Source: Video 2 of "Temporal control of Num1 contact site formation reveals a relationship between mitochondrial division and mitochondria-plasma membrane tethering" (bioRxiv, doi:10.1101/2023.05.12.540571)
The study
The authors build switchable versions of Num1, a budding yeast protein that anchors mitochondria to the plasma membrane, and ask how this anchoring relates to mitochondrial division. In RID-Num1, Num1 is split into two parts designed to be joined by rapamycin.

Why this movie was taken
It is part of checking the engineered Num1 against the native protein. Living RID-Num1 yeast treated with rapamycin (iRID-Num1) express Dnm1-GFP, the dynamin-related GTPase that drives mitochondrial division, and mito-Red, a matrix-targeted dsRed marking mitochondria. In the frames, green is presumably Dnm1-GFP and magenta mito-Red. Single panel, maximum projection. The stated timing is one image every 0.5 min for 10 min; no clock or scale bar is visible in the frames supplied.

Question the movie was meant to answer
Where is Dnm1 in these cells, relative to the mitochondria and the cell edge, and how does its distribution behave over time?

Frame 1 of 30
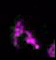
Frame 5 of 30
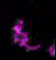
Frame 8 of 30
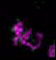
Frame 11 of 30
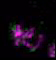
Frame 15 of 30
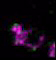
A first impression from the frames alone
The lasting Num1 cluster forms close to where the mitochondrion's rounded end lay before any cluster was visible. In frame 1 a matrix-rich rounded end lies at the far end of the thick mass. In frame 5 the curved tubule ends near the same place, although the rest of it has swung to a new path. The compact GFP cluster, probably Num1, later settles within roughly a tubule's width of that spot and stays there to the end. The notes treated the first change as a general rearrangement and did not connect the two places. One inference is that the end was already resting against the cortex and that this contact seeded the cluster, since mitochondria are known to drive assembly of some native Num1 patches. The cortex could instead simply confine both end and tubule to the same corner. The eye, not a track, supports the match in position, and tubule identity is lost between frames 1 and 5.

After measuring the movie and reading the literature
Anchor spot settles near an old mitochondrial tip
In one yeast cell, one of two lasting spots of a mitochondrial anchor protein ends up about 0.3 µm from where a mitochondrial tip had been, but the first spots seen under that part of the network lay farther away, so the movie does not show that the tip marked the place.

What cannot be tested comes first: whether tips seed clusters needs many cells, depth and a membrane marker. There is one cell here, as a projection, and the only other movie has no Num1 signal.

Num1 fastens yeast mitochondria to the cell membrane. In this experiment its two halves are joined by rapamycin, and the first reader suggested that a new anchor spot arose where a mitochondrial tip already rested. The nine distinct images match Fig. S3A, and the other file matches the Dnm1 movie; the files are swapped, so green is Num1.

The end of the observation holds. A rounded mitochondrial end lies at (37,46) in frame 1, and from frame 18 a GFP focus sits 2.2-2.4 pixels away, about 0.3 µm, within the 4-pixel tubule width, in all 15 analysis settings. It then stays within 0.5 pixel.

The beginning does not hold. The first off-tubule focus under this arm, in frame 5, is about 10 pixels from the old end. In frames 8 and 11 the distance is about 5 pixels, and in frame 15 about 4, at the edge of a tubule width. Green at the old end drops from 68 to 16-21 for four images and returns as the focus arrives. Fig. S3A shows the same order. Some results weaken this reading: the frame 5 spot may be a separate focus, early positions vary by about 2 pixels with the settings, and the tip has some green in frame 1, which red bleed could explain.

The counts give the tip idea little support. One of two lasting clusters lies at a frame 1 end, and one of three ends gains a lasting cluster. About 4% of the drawn cell outline is as close to the end, but 14-29% of the outline that was already near mitochondria is, and the match was chosen after the fact. I infer, at about 65%, that tip, arm and cluster share a corner of the cell; cause and cortical contact are untested.

The paper reports rapid mitochondria-associated clusters and arrows this one, without analysing where it started in the text and figures examined. That mitochondria drive Num1 clustering is known; the nearest paper opened is PMC12033498. The original study could not be opened. A possible early shift in position, against the near-immobility described for established contacts, is a weak lead from one cluster.

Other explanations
1) The tip's earlier cortical contact seeded the cluster (first reader): about 15%. For: 0.3 µm final separation; some green on the tip at 0 min. Against: that green does not persist; the lasting focus is first seen 4-6 px away; 2 of 3 tips gain no lasting cluster and 1 of 2 clusters has no tip.
2) A fixed cortical feature (ER contact, lipid patch) held both tip and cluster: about 10%. For: the focus stays within 0.5 px for the last four images. Against: no marker; nothing distinct there in frames 5-11.
3) Projection coincidence, tip and focus at different depths: about 10%. Cannot be excluded from a maximum projection.
Artefacts: drift about 1 px. Green is chroma-compressed and bleeds with red, so frame 1 and 5 values are weak; the focus of frames 18-28 is robust to all 15 settings and present in Fig. S3A.

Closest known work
Nearest opened: PMC12033498 (passages). Same: unassembled Num1 sits on ER and plasma membrane, then arriving mitochondria drive its clustering into stable contacts. Differs: native Num1 in buds; no test of earlier tip sites. Left as new: only a possible early shift in cluster position.
PMC11883241 (opened, passages): uses RID-Num1 and says Num1 contacts show little movement. Differs: studies ERMES number.
PMC6297085 (opened, passages): blocking mitochondrial entry into buds reduces Num1 patches.
PMC6080947 (opened, passages): agrees for a subset of patches, but finds bud-tip clusters independent of mitochondria and motile cytoplasmic foci when ER tethers are lost.
Kraft and Lackner 2017 (PMC5626545): tried, not in the open collection; known only through these papers, so its own movies of cluster birth could not be checked.

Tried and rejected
Drift as the cause of the shift: rejected, neighbour moves about 1 px. Red bleed as the source of the settled focus: rejected, stable over 15 settings. Dnm1 identity of green: rejected by the Fig. S3A match. The second lasting cluster, at (23,32), (23,33), (21,35) in frames 21-28, as support: it lies 11-19 px from the three frame 1 ends though within about 1-1.4 px of frame 1 mitochondrial signal. My own first wording, "slides in, not seeded there": withdrawn, since identity of the early foci is not shown. First outline estimate replaced by the fitted scale.

